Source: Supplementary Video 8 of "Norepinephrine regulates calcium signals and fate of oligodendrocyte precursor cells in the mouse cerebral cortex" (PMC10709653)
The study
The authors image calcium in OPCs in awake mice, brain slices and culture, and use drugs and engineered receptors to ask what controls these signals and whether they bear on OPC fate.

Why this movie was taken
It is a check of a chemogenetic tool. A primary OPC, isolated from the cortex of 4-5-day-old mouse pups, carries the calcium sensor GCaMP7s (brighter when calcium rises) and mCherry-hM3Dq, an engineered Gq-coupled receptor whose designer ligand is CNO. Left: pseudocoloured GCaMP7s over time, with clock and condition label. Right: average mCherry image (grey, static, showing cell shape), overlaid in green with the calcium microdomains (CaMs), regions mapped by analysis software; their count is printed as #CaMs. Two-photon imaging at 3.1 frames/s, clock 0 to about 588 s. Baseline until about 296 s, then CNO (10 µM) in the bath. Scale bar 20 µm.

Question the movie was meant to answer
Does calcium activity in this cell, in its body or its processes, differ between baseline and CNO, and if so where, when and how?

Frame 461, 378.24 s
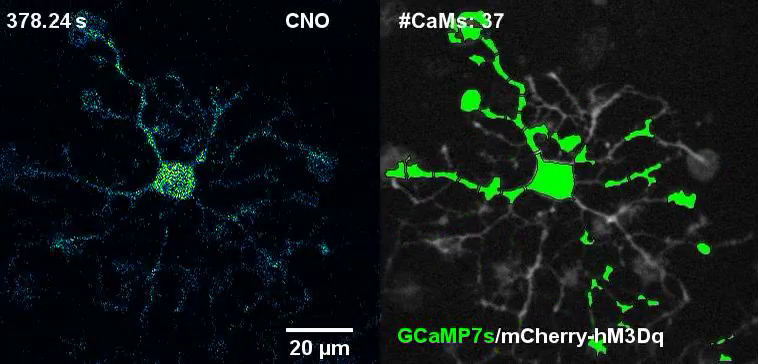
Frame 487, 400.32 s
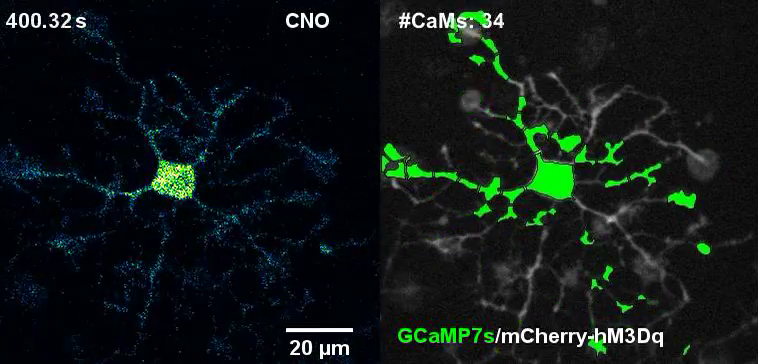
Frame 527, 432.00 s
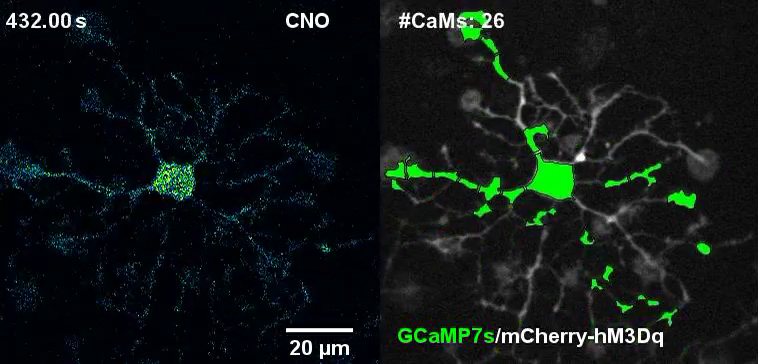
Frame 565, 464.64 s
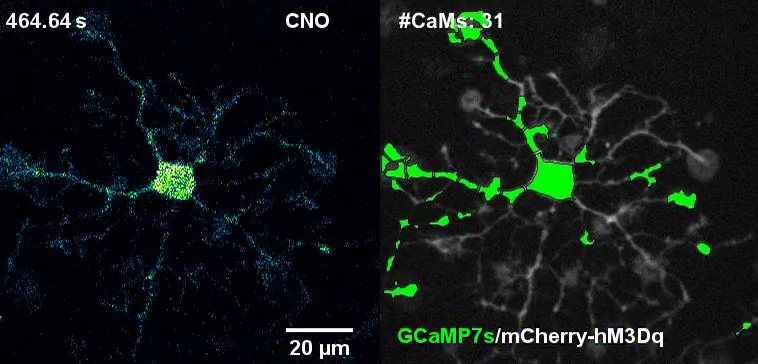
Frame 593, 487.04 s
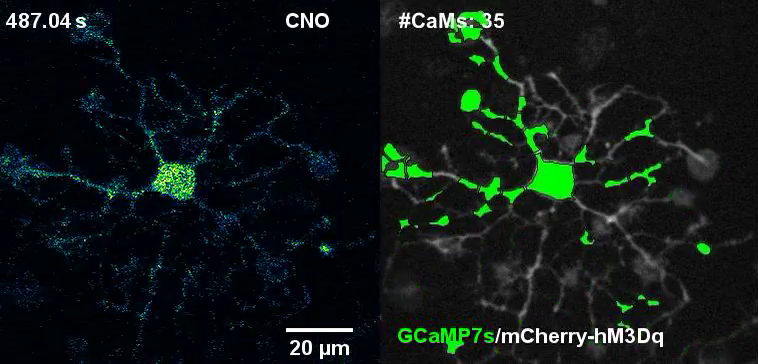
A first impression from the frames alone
One branch cycles about every 33 s under steady CNO, and the soma joins only some cycles. Seen: in my notes, GCaMP7s in the distal upper-left process peaks near 376, 409, 443, 476 and 541 s. The spacing is about 33 s, with one expected cycle near 509 s less clearly separated. The soma peaks near 409, 466 and 501 s and is at its trough at 443 s, when the branch peaks. The soma's 466 s peak comes before the next branch peak, so the two are not in fixed phase. Known: IP3-driven release with store refilling can oscillate. Inference: the branch may hold its own oscillator, loosely coupled to a slower or cycle-skipping soma. Only about five cycles were seen, so a chance rhythm is possible.

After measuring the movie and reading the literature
One branch pulses apart from cell body
In one cultured myelin-precursor cell, after a drug switched on an engineered receptor, the outer part of one branch brightened with calcium six times, about 33 seconds apart, while the cell body peaked only three times; whether this spacing is a true rhythm is not established.

The claim that matters most, a local clock in the branch, did not pass its test. After correcting for the 14 regions searched, the rhythm has p = 0.068 by autocorrelation and 0.108 by interval regularity; the spectral test on the branch alone gives 0.07. Raw traces, further CNO cells and blockers are not available here.

What the reader saw is nevertheless in the pixels. In one OPC, the outer part of the upper-left process peaks six times after CNO, near 377, 410, 444, 474, 512 and 541 s, spaced on average 32.8 s apart. The peaks repeat in both pixel halves, with no drift or repeated frames. The cycle the reader could not separate is there, but broad.

The soma peaks three times, at 408, 466 and 500 s. One of six branch peaks coincides with a soma peak; two have one 8-12 s earlier; two, at 444 and 541 s, have none near; the first falls during the soma's long rise. The inner branch follows the soma (r = 0.74), which shows that the measure can find coupling, whereas the outer branch does not (r = 0.08; best lag p = 0.59). Thus some distal events stay local. Three soma peaks are too few to speak of skipped cycles.

The reader's picture of a single special branch needs narrowing. Of 14 regions, one other, the left tip, shows similar spacing, with one weak peak. It follows the upper-left branch by 8-20 s in five of five paired cycles (p = 0.007 before correction for five pairs). That counts against separate oscillators and suggests coupling or a common drive, although few cycles were seen.

The likely biology is ordinary: continued Gq signalling causes repeated calcium release in parts of a branched cell. The release mechanism, refilling and any oscillator are untested here. In the two phenylephrine movies the ~33 s rhythm appears in neither; one shows a faster, shorter burst in a single process.

The source paper reports the rise in frequency and says microdomains can act independently. Supplementary Fig. 9 plots repeated peaks in microdomains of this very cell and in the somata of other CNO cells, about 24 and 30 s apart by my reading; main Fig. 7 has no calcium traces. The nearest other paper opened, PMC9007940, reports Gq-driven oscillations in human OPCs averaging about 100 s, per cell. What is left as new is the timing of one branch against one soma, in one cell.

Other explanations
1. Irregular local events with a refractory period that look periodic by chance. For: family-wise p = 0.068 and 0.108, 12 of 14 regions not regular; gamma intervals of CV 0.3-0.35 give CV <=0.11 in 1.7-2.9% of draws before any choice of region. Against: halves give 32 and 35 s, and one more branch has the same mean spacing. About 0.45.
2. Coupled branches or a common drive, with a delay between them, not separate oscillators. For: left tip follows UL by 8-20 s in 5 of 5 paired cycles; best-lag r = 0.62, p = 0.007 uncorrected. Against: one weak left peak; two series with similar spacing keep an offset by chance for a few cycles. About 0.3 (overlaps with rival 1).
3. Branch as a delayed copy of the soma. For: 3 of 6 branch peaks lie within 12 s of a soma peak. Against: best-lag r = 0.30, p = 0.59; no soma peak near 444 or 541 s. About 0.05.
4. Drift, focus, laser or display scaling. Against: regions move in opposite directions, background flat after 296 s, drift <=0.2 px. Focus was not measured separately. Below 0.03.
5. Out-of-focus soma light in the proximal region. Could blur the boundary, not the distal peaks. About 0.2 as a contribution.

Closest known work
Nearest: PMC10709653 (source, opened). Same cell; plots its CaM traces and says CaMs can act independently. Left as new: timing of the UL branch against the soma in one cell, and an unproven ~33 s spacing.
PMC9007940 (opened): Gq agonists induce oscillations averaging ~10 mHz (about 100 s) in human OPCs, with store release and store-operated entry. Same: Gq-driven OPC oscillation. Differs: per-cell traces, native receptors, slower; no branch-soma comparison in the passages read.
PMC12950554 (opened): hM3Dq/CNO raises amplitude and lowers frequency of spontaneous transients in Schwann cells after three days; per-cell.
PMC11089000 (abstract only): astrocyte process signals integrate conditionally at the soma.
PMC3796547 (abstract only): compartmentalised calcium oscillations in developing neurons.
From memory, unchecked: 1990s work on local wave-amplification sites in oligodendrocyte processes; one search did not find it.

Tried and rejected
My earlier wording that branches share a period but not a phase, as independent oscillators, is withdrawn: only 2 of 14 regions cycle, and those two keep a fairly steady offset. Rhythm as an established fact: rejected after family-wise correction. Cycle skipping: untestable with 3 soma peaks. Fixed travelling direction: rejected. Drift, repeated frames, saturation: rejected as causes. A check failed for memory and was rerun as a check. Soma and right-tip interval p values in a check are meaningless (too few peaks) and ignored.

